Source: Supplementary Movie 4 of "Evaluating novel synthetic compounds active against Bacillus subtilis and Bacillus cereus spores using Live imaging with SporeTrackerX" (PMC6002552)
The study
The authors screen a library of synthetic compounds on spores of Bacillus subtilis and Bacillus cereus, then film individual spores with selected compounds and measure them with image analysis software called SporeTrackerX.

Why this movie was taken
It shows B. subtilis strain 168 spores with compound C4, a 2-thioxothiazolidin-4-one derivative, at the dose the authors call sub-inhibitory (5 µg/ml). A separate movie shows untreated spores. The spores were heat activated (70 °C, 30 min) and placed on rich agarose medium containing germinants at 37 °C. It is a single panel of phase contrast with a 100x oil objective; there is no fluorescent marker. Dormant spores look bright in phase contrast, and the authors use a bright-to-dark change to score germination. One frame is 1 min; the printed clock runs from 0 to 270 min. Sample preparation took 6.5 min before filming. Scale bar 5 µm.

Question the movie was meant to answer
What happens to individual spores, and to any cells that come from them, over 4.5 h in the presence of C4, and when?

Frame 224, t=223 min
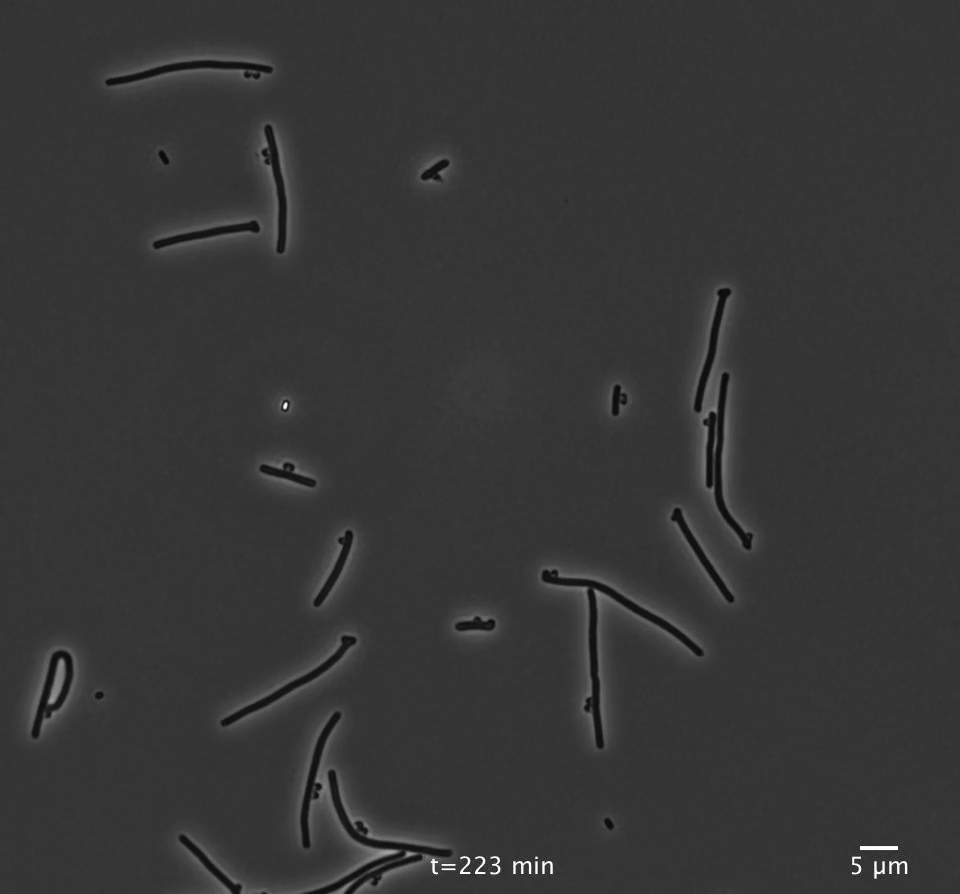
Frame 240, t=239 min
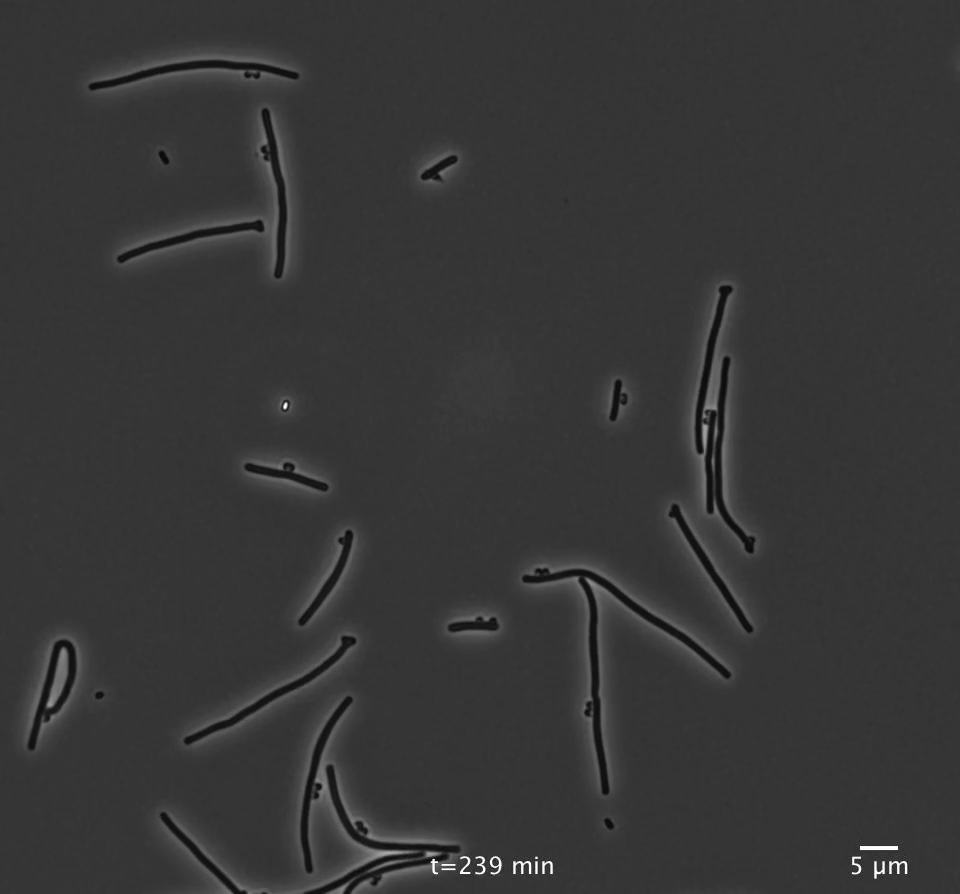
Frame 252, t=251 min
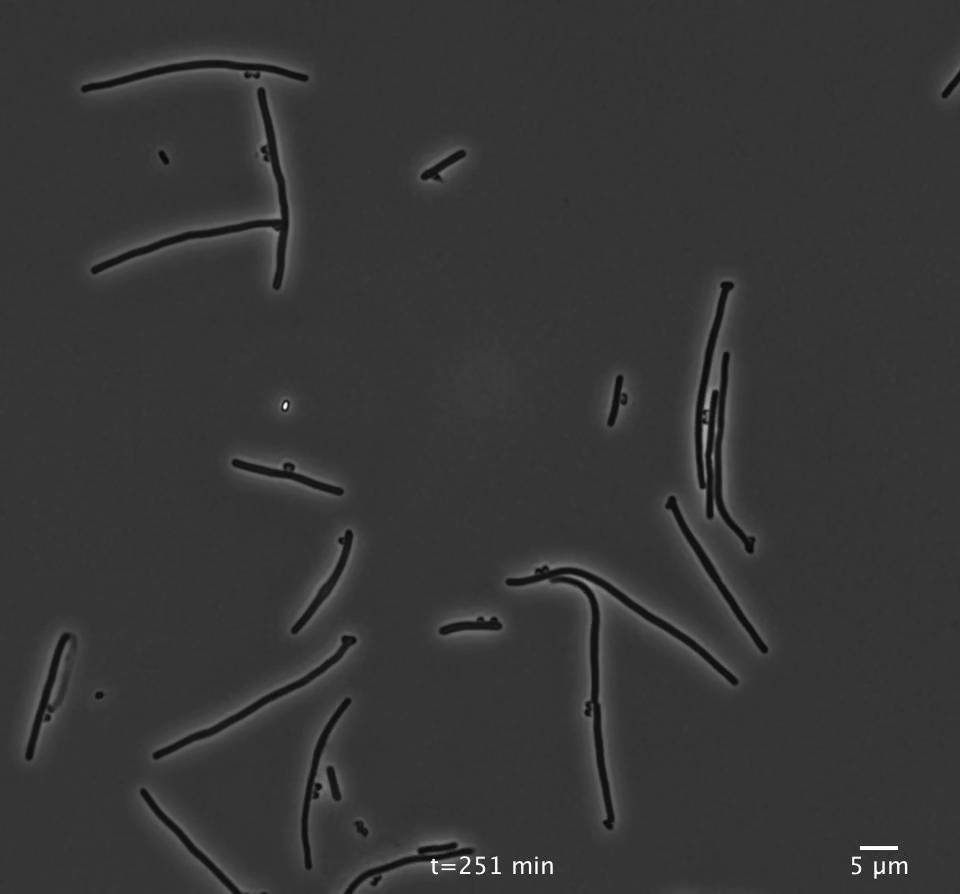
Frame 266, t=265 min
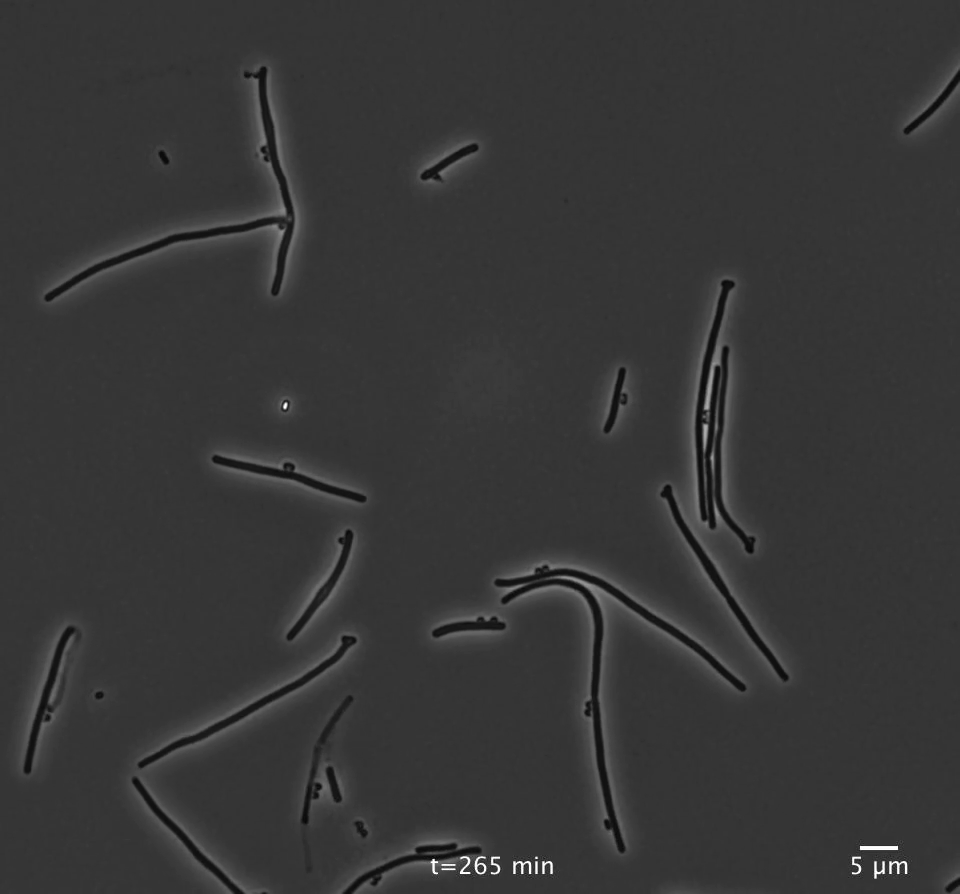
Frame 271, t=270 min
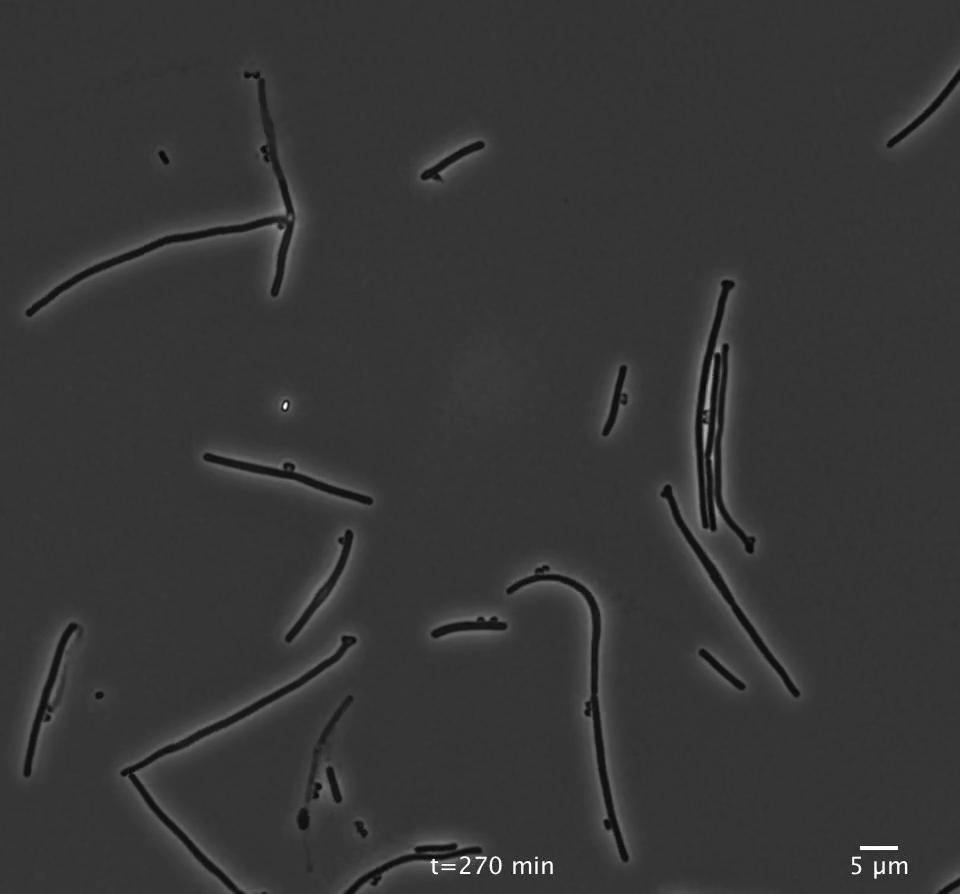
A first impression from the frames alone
Sudden shortening comes with or before loss of cell contents. Seen: the curved rod shortens from about 27 to 24 µm in one minute while staying dark, some 14 min before leakage is visible. The upper chain contracts by about 2.5 µm a minute before bursting, and the vertical rod's tip draws back as it turns grey. Inference: turgor or ion loss precedes wall rupture. De-energised cells with unrestrained autolysins fit this. A second possibility not raised in the notes is prophage lysis: strain 168 carries inducible prophage elements such as PBSX, and a holin that permeabilises the membrane before an endolysin opens the wall could give the same order. The two make different predictions.

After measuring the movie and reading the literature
Some drug-treated bacteria deflate suddenly before visibly leaking
In 4 of the 9 losses of cell contents that could be judged in Bacillus treated with compound C4 or C1, the cell or part of a chain first became abruptly shorter and thinner, which suggests that internal pressure fell before the bulk contents left; why it fell is not known.

What cannot be said comes first: no movie here can show membrane voltage, ion loss or which layer fails first.

What can be seen is real. A growing rod is stretched by its internal pressure, and the curved C4 rod abruptly loses that stretch: 25.50 to 22.69 µm in one minute (-11%), both tips drawn in, width down about 8% in all fifths, while a neighbour is unchanged. Frame and background are stable. Core and halo do not fall in that minute. The halo then fades from 3-6 min and the core greys after 12-14 min. Leakage is therefore gradual and begins earlier than the first reader said.

The upper chain contracts 7.6% one minute before it bursts, and its surviving end does not narrow. The vertical rod contracts and greys in the same interval, so it gives no order.

How general is this? Of 13 losses noticed in C4 and C1, 9 could be judged. Contraction came first in 4 (2 of 6 with C4, 2 of 3 with C1), coincided in 1 and was not detected in 4. Two further cells contracted and did not burst: a C4 chain tip and a C1 L-cell that faded for 90 min. Shrinkage first is thus one course, not the rule, though a gap shorter than a minute would be missed. Untreated cells showed none in 478 pairs, but only to frame 210, before most of the treated events. C3 was not testable.

Turgor loss through a breach that passes small solutes first is the best account of the contractions (about 0.75, inferred). Shortening with thinning argues against wall digestion alone. Against the account, the C1 L-cell lost halo at once and the C4 chain went on lengthening. A pinhole through wall and membrane would look like membrane-first failure. Autolysins after de-energisation and prophage holins both stay open.

The paper reports lysis and suggests wall-synthesis inhibition or autolysis. Figure 8 shows this rod from just after the contraction; Figures 3, 5 and 6 and the supplement search add nothing on it. The nearest opened paper shows about 7% shrinkage under osmotic shock in E. coli. What is left as new is spontaneous contraction of that size in some drug-treated B. subtilis before lysis: an unreported detail of a known kind. Propidium iodide with a potential dye, at seconds resolution, would decide the order.

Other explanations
1. De-energised membrane with unrestrained autolysins (the reader's idea): 0.2, inside the membrane-first share. For: the paper suggests wall synthesis or autolysis; prodigiosin permeabilises B. subtilis and lysis needs lytic genes (PMC4729933). Against: no voltage data; events are asynchronous and can stop within one chain.
2. PBSX or other prophage holin-endolysin: 0.15. For: acts in a small subpopulation and leaves ghosts with largely intact wall (PMC5589764). Against: 12 min is long beside the lambda gap of about 19 s (different phage and host); one C1 cell stayed unburst 90 min. No induction test possible.
3. Wall digestion alone: 0.07. Isotropic digestion shortens but widens E. coli (PMC10865782); here both fall.
4. Focus or tilt: 0.03. Neighbour and background unchanged, tips retract in plane.
5. Osmotic change of the pad: 0.03. Neighbour did not shrink in the same minute.

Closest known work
Nearest opened: PMC8372035 (passages), single-cell lysis in E. coli under a beta-lactam; about 7% shrinkage under imposed osmotic shock. Left as new: spontaneous contraction of similar size in C4- and C1-treated B. subtilis, in part of a chain, before loss in 4 of 9 judgeable losses.
PMC6002552 (opened): same cells, lysis only.
PMC10865782 (passages): lambda lysis in E. coli; membrane energy lost about 19 s before lysis; same order, much shorter.
PMC5589764 (passages): PBSX ghosts and vesicles in B. subtilis; no shrinkage in passages returned.
PMC4729933 (passages): prodigiosin permeabilises B. subtilis, autolysin-dependent lysis; no single-cell length change in passages returned.
PMC13729185 (keyword search): only time-lapse methods returned.
Abstract only: PMC13420454 (E. coli peptides, arrest with permeabilisation), PMC8689514 (shrinkage on death in yeast).
From memory, untested: single-cell peptide studies on B. subtilis that report shrinkage at permeabilisation; search 36 did not find them, so novelty is uncertain.

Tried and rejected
Length tracking with short cells included was too noisy (1st percentile about -6%); repeated with longer objects and an area criterion. Flagged events that were not contraction: compartment loss, cell separation, swollen-tip noise (C1 640,108), fragmentation of a grey ghost. Apparent full recovery of the long chain is not claimed: its distal part stayed thin; its length jump at 270 is contact with another rod. The a check traces of the vertical rod, bottom chain and C1 small cell mixed objects and were not used. Halo supports delayed loss in two C4 cells but not in the C1 L-cell. Prior contraction was tested for the other losses and found in only one more.

